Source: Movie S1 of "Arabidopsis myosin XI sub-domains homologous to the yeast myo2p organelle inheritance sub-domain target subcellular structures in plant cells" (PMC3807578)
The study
The authors fuse YFP to a 42 amino-acid piece of the tail (the "PAL sub-domain") of individual Arabidopsis myosin XI motor proteins, express each fusion transiently in Nicotiana benthamiana leaf epidermal cells by Agrobacterium infiltration, and examine where the fusions localize and whether they affect organelle motility. The fragments lack the motor domain.

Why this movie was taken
It is one of four time-lapse examples of single fusions, here the PAL sub-domain of myosin XI-1, expressed alone. Single panel, one channel: yellow is YFP and reports where the fusion protein is. There is no separate organelle marker. Confocal microscopy, 12 frames; printed clock from 0 to 35.849 s, so about 3.3 s per frame if evenly spaced. Scale bar 25 µm.

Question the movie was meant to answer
Where is the YFP signal in the cell, and does its position change or stay the same over about 36 s?

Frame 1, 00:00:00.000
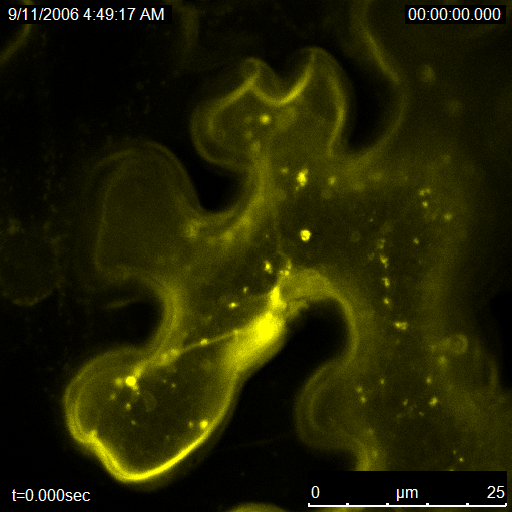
This is a tobacco-relative leaf epidermal pavement cell, whose interlocking lobes are mostly filled by a vacuole, leaving cytoplasm as a thin cortical layer and as strands crossing the vacuole. In such cells, myosin XI motors walk along actin bundles in these layers, carrying organelles and driving streaming, while their tails are thought to select the cargo. The YFP fusion here keeps only a 42-residue piece of the myosin XI-1 tail. With no motor domain it cannot walk, so directed movement would mean that it rides on something the cell's own motors carry, or drifts in flowing cytoplasm. The movie asks where this piece settles and whether it stays there.

At the start, the fusion is divided between a diffuse pool and discrete bodies. The diffuse pool follows the cell margin around the lobes, as cytosol would, and fills a bright mass at the neck of one lobe, probably thick cytoplasm, though a nucleus or aggregate is possible. A thin strand runs from this mass into the lobe, with puncta along it. Other puncta, about a micrometre or less across, are scattered or lined up in a row, perhaps along an actin bundle. Without a marker they could be organelles or protein clumps, and one frame cannot show whether they move.

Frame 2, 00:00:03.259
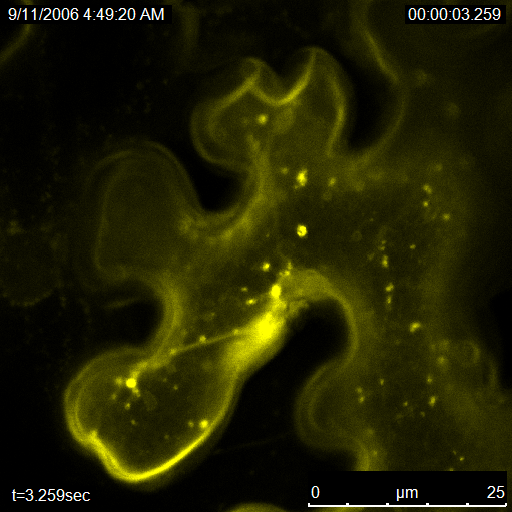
The bodies carrying the tail fragment move independently while the diffuse pool keeps its place along the cell margin. One punctum in the cortex beyond the row shifts by nearly 2 µm, and another beside the thick cytoplasm at the lobe neck appears to have moved about 2 µm toward it, or roughly 0.6 µm/s each if these are the same bodies. Two puncta in the row draw closer together, the large round body slips by well under a micrometre, and the cluster above it and the brightest body in the lobe barely move.

Neighbours behaving so differently rule out a shift of the whole leaf and argue against uniform streaming. Since the fragment cannot walk, these bodies are probably organelles or clumps moved intermittently by the cell's own myosins on actin, with the still ones tethered or unengaged. Local flow remains possible, and two frames cannot separate steady runs from random wandering.

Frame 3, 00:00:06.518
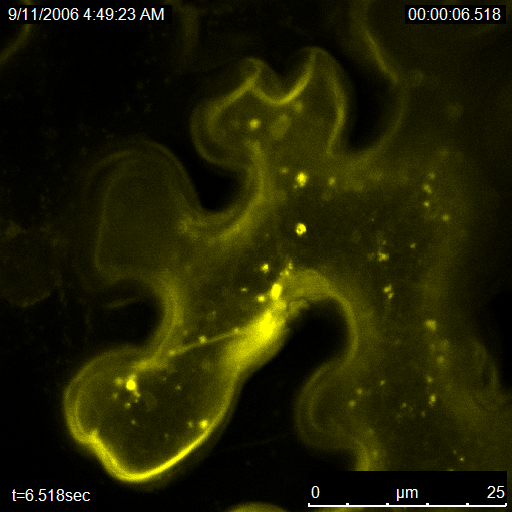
Some bodies carrying the tail fragment keep travelling, which favours sustained transport over random wandering. The punctum beside the thick cytoplasm at the lobe neck moves about 1.4 µm closer to it, and the one in the cortex beyond the row moves about 2 µm, or roughly 0.4 and 0.6 µm/s if these are the same bodies as before. The cell's own motors probably supply the force, but these speeds do not show how the bodies are coupled to them. In this leaf epidermis, organelles and inert protein inclusions alike move at a few tenths to about 1 µm/s, and both may be swept along in local streams that myosins create (PMC4591342).

In the upper lobe, a punctum and a larger, fainter body beside it both shift about 1 µm in a similar direction, as they would in a shared local stream or on a common actin track. The two close puncta in the row draw together again. The large round body, the cluster above it and the brightest body in the lower lobe again hardly move, suggesting tethering or a place outside any stream, while the diffuse pool keeps its distribution along the margin.

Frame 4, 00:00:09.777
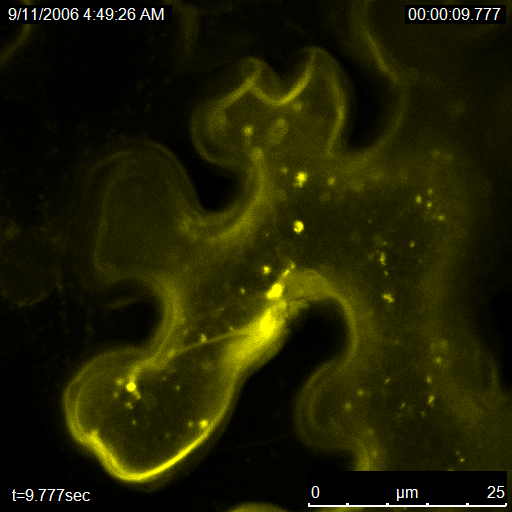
Transport of the bodies carrying the tail fragment now ends in an encounter at the lobe neck. The punctum that had been closing on the thick cytoplasm is no longer separate, and the bright body there has lengthened toward where it was. The two have probably come into contact, though overlap in depth would look the same and fusion cannot be claimed.

In the upper lobe, the punctum moves a further 1.2 µm or so while its larger, fainter neighbour shifts about half that, which fits separate tracks or local paths better than one uniform stream. In the far cortex, the body that had travelled about 2 µm in each of the last two intervals disappears, probably carried out of the focal plane, so its run cannot be followed further.

The strand at the lower lobe neck keeps its course, but a punctum that sat at its thick end now stands off to one side, so bodies can leave such a strand without the strand itself moving away. The brightest body in the lower lobe still barely moves. A bright, thread-like link has joined it to the cytoplasm of the lobe margin since the start, apart from a near-gap one frame ago, so a cytoplasmic thread may help hold it. The diffuse pool remains along the margin.

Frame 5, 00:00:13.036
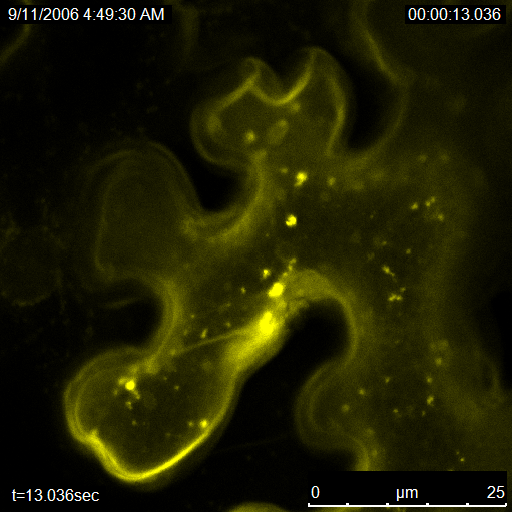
A body that had been creeping now runs, so slowness here is at least partly a temporary state. The large round body moves about 1.2 µm, roughly 0.4 µm/s, while the cluster above it stays in place. In the first 10 s it had already drifted about 1.3 µm in all along much the same heading, so it was not firmly tethered; this is an acceleration rather than a release from complete rest. It moves as an intact unit and keeps its notched outline, probably because it has engaged a track more fully or entered a faster local current.

In the far cortex, two bodies shift about 1 µm on nearly parallel paths, while a clump nearer the cell interior moves just under 1 µm in a different direction and spreads out. Separate actin tracks, or separate narrow currents along them, would explain this better than one stream. In the upper lobe, the punctum travels another 0.8 µm as its fainter neighbour nearly stops.

The thread to the brightest body in the lower lobe is breaking up, yet that body hardly moves, which weakens my suggestion that the thread holds it. The diffuse pool remains along the margin.

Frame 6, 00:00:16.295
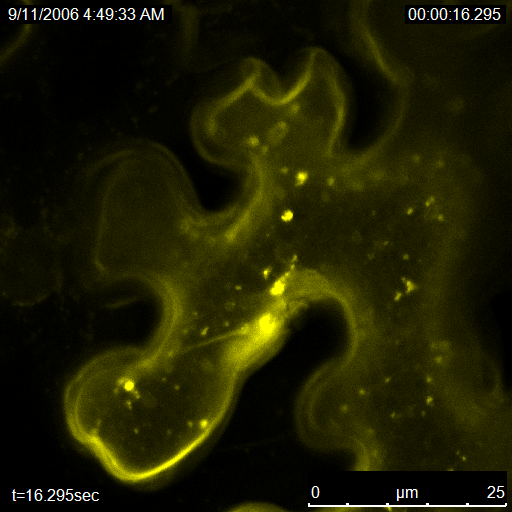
The large round body is still under way but slower, covering about 0.8 µm (roughly 0.25 µm/s), while the cluster above it stays put. Its second step continues in a similar direction, which suggests sustained engagement with a track rather than a brief slip, though a local current is not excluded.

The far cortex changes most. An elongated body disappears from its place, and the clump below it becomes a compact, irregular body with a smaller one beside it. The elongated body may have travelled about 3 µm (near 1 µm/s) to join the clump, or the clump may have rearranged while the other left focus. Nearby, one punctum moves about 0.9 µm while those beside it barely shift, again favouring individual engagement over bulk streaming.

In the upper lobe, the punctum advances about 0.7 µm past its nearly stationary, fainter neighbour. The brightest lower-lobe body remains fixed, and the diffuse pool keeps to the margin.

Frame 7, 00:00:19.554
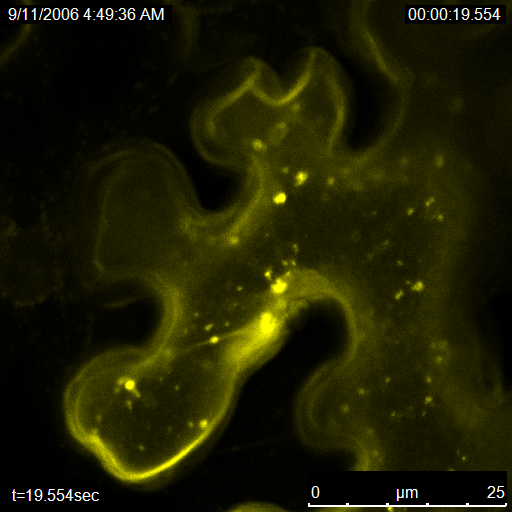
The large round body accelerates instead of stopping: it covers about 2.4 µm, roughly 0.7 µm/s, along much the same heading as its last two steps, while the cluster nearby stays put. A third step with varying speed favours directed travel over random wandering, either on an actin track with changing load or in a narrow current that misses the cluster.

The cytoplasmic strand at the lower lobe neck now carries a bright punctum midway along it. If this is the faint body that lay where the strand leaves the thick cytoplasm, it travelled about 4 µm at over 1 µm/s, within the range for myosin XI-dependent transport; otherwise it came into focus there. Such strands usually contain actin bundles.

Above the neck, the chain of puncta that has trailed from the far side of the bright body since the start breaks into separate puncta, so the chain was a loose association. This says nothing about the punctum that met the bright body on its other side, which has not reappeared. In the far cortex, the compact clump moves about 1 µm from its nearly still companion. The brightest lower-lobe body and the diffuse margin pool hold their places.

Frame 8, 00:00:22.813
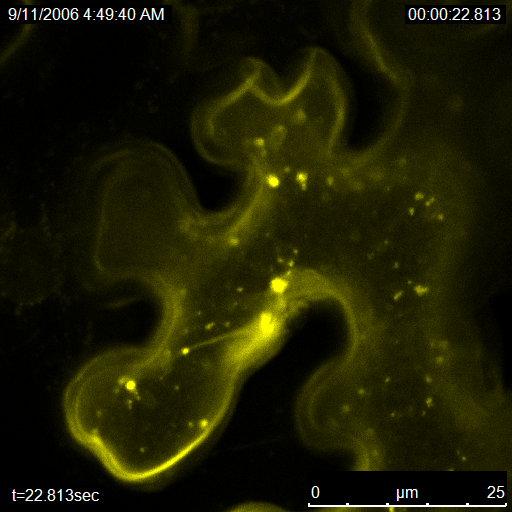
The strand at the lower lobe neck is now clearly a transport route. Its bright punctum travels about 4 µm further into the lobe, roughly 1.2 µm/s, along the line of the strand. This matches the speed inferred for the previous interval and supports travel there over a chance appearance in focus. The strand keeps its course as the punctum passes, so the punctum moves along it rather than being swung with it, probably on actin by the cell's myosins or in flow that they drive within the strand.

The large round body keeps its pace, moving about 2.3 µm (0.7 µm/s) toward the upper lobe past the nearly stationary cluster. A fourth step again favours sustained track engagement.

At the neck, the punctum beside the bright body is gone and that body is rounder, so the two may have joined, or the punctum left focus. A new body appears in the far cortex among puncta that hardly move. The brightest lower-lobe body and the diffuse margin pool remain in place.

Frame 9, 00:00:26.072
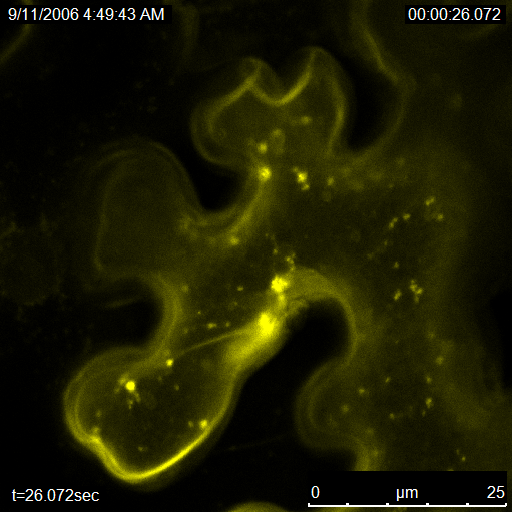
Transport along the lower-lobe strand continues but slows: its bright punctum covers about 2.5 µm, roughly 0.75 µm/s, and arrives beside the cytoplasm lining the far side of the lobe neck. The strand still trails back to the thick cytoplasm, now slightly bowed, so it probably bridges the vacuole between the two cytoplasmic layers. The slowing may reflect fewer engaged motors or a more crowded track there.

The large round body also slows, to about 1.5 µm (0.45 µm/s), as it reaches the upper lobe neck. A punctum inside that lobe shifts about 0.7 µm toward it, and such convergence argues against one shared stream. In the far cortex, two puncta appear to move nearly 3 µm inward while two neighbours hardly move, again favouring individual engagement.

The bright body at the lower neck is knobbly again, so it is more likely a cluster of bodies than the product of a fusion. The brightest lower-lobe body and the margin pool stay put.

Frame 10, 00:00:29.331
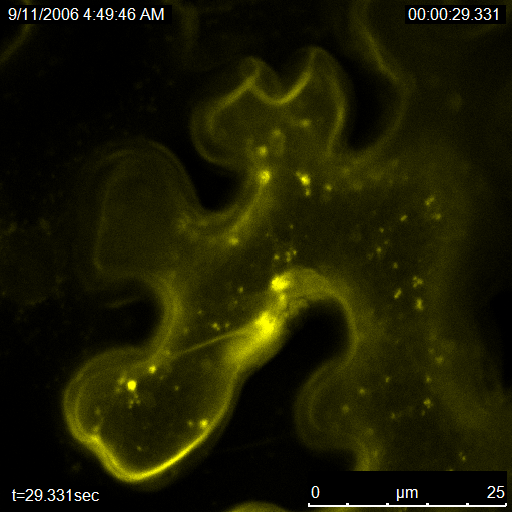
The moving punctum that crossed the lower lobe neck has apparently passed from the strand into the cytoplasm lining the lobe, so its transport does not end where the strand does. It travels about 2.4 µm (0.7 µm/s) at nearly its previous pace, while the strand stays behind, still reaching the margin. The cell's myosins have probably carried it onto a connecting cortical actin track, although local flow could contribute.

The large round body instead stops at the upper lobe neck, slipping back about 0.4 µm after its long run. The punctum just inside that lobe slips similarly, so both may be following a small shift of the local cytoplasm. Detachment from the track or tethering could explain the halt.

In the far cortex, a cluster separates into two bodies nearly 3 µm apart while its neighbour hardly moves, suggesting that at least some clusters are loose associations. The brightest lower-lobe body and the diffuse margin pool remain in place.

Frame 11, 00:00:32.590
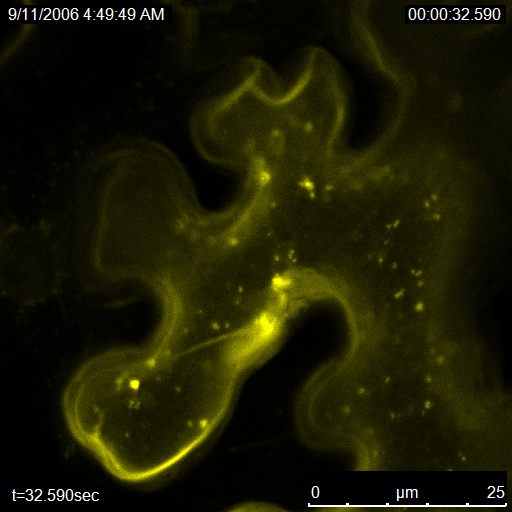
The punctum that crossed the lower lobe neck stops advancing and shifts sideways instead, about 0.8 µm (0.25 µm/s), nearly at right angles to its earlier run and toward the cell edge. It also becomes fainter and more blurred, so it is probably sinking out of the focal plane within the margin cytoplasm. Its run along this path has ended, perhaps because it left its track or moved to another, though local flow could also deflect it. The strand persists.

The large round body stays parked at the upper lobe neck. The punctum above it is no longer distinct, and signal now extends from the body toward its former place. It may have moved about 1.5 µm to meet the body, or left focus. The neighbouring cluster and a punctum farther inside that lobe both shift about 0.7 µm in a similar direction, so some local flow probably adds to individual transport.

In the far cortex, one body moves about 1 µm inward while a clump separates into two puncta, again consistent with loose association. The diffuse pool keeps its place along the margin.

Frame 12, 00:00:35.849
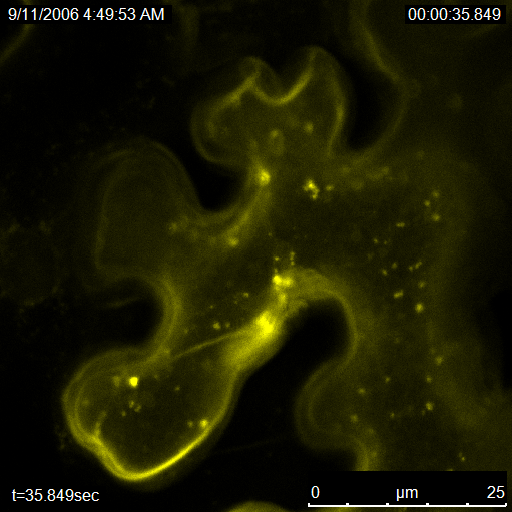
The punctum that crossed the lower lobe neck is no longer distinct where it had shifted sideways. It had been dimming, so it has probably left the focal plane, but it may have moved away unseen and its fate is unknown. The strand it used persists without a visible passenger, consistent with a cytoplasmic bridge that outlasts individual transport events.

The large round body stays parked and the signal extending from it is gone, which fits either a joining or a loss of focus. At the lower neck, the bright body resolves into two bodies side by side, so it is a cluster rather than one fused body. Other bodies still travel: one in the lower cortex appears to move about 1.4 µm (0.4 µm/s), while a nearby punctum barely shifts. The brightest lower-lobe body slips about 0.4 µm, so it is held loosely rather than rigidly, and the small group beside it spreads apart.

Over 36 s, the fragment keeps its division between discrete bodies and a diffuse pool that dims but does not move, while many bodies change position. Intermittent transport that depends on the cell's own myosins, by direct carriage or local flow, explains this best; the bodies' identity remains unknown without a marker.

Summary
In this *N. benthamiana* epidermal cell, the myosin XI-1 tail fragment occupies a diffuse pool along the margin and in thick cytoplasm at the lower lobe neck, and many discrete bodies. Lacking a motor, the fragment cannot walk, so its bodies probably move as cargo of the cell's own myosins on actin or in local streams that these motors drive.

Transport is intermittent. The large round body creeps about 1.3 µm in the first 10 s, then runs roughly 8 µm along much the same heading to the upper lobe neck by 26 s at 0.25–0.75 µm/s, and stays parked. A bright punctum is on the cytoplasmic strand at 19.6 s and covers about 6 µm by 26.1 s. It passes into the lobe cytoplasm by 29.3 s, shifts sideways while dimming and is lost from view by 35.8 s, while the strand persists. The cluster near the round body stays put through 26 s but has shifted about 1.6 µm by the end. Far-cortex bodies gather and separate, and a pair beside the lower lobe margin scarcely moves.

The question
The movie answers the question clearly for position and movement, but only partly for location, because there is no organelle marker. The diffuse signal and discrete bodies coexist in every frame. The diffuse pattern is nearly unchanged between 0 and 35.8 s although the overall signal dims by about a fifth, probably by bleaching, whereas many bodies change position. The frames from 9.8 to 26.1 s show this best: the round body and the strand punctum travel micrometres while the margin pair stays fixed within about 0.1 µm, which excludes a shift of the whole leaf. The bodies could be organelles or protein clumps, and their speed cannot decide: inert inclusion bodies in this same leaf epidermis move much like Golgi, mitochondria and peroxisomes (PMC4591342). The diffuse pool is probably cytosolic; in earlier work with other myosin XI tails, shorter pieces gave more unspecific cytoplasmic label and few puncta (PMC1802837). With no control cell, the movie cannot say whether the fusion alters motility, and it does not show actin or motors directly.

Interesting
Bodies within one cell switch between slow and fast travel, while the margin pair stays fixed. Stationary bodies may be anchored, perhaps at membrane contacts, may lack engaged motors, or may lie outside the streams. I am confident of the behaviour, not of the cause. Imaging with actin and ER markers, before and after latrunculin B, would test this.

Fainter, oval bodies a few micrometres long persist in the upper and lower lobes. A ring-like body of similar size lies in the far cortex at 0 s, shifts about 2 µm by 3.3 s and has faded by 6.5 s. These could be plastids or vesicles that carry the fragment, or organelles outlined by cytosolic fusion. My confidence is low; plastid and tonoplast markers, with free YFP as control, would separate these options.

A short projection extends inward from the lower lobe margin from 29.3 s to the end, where only a small bump was evident at 0 s. It may be a forming cytoplasmic strand, or one entering focus. My confidence is low to moderate; fast z-stacks with an actin marker would decide.

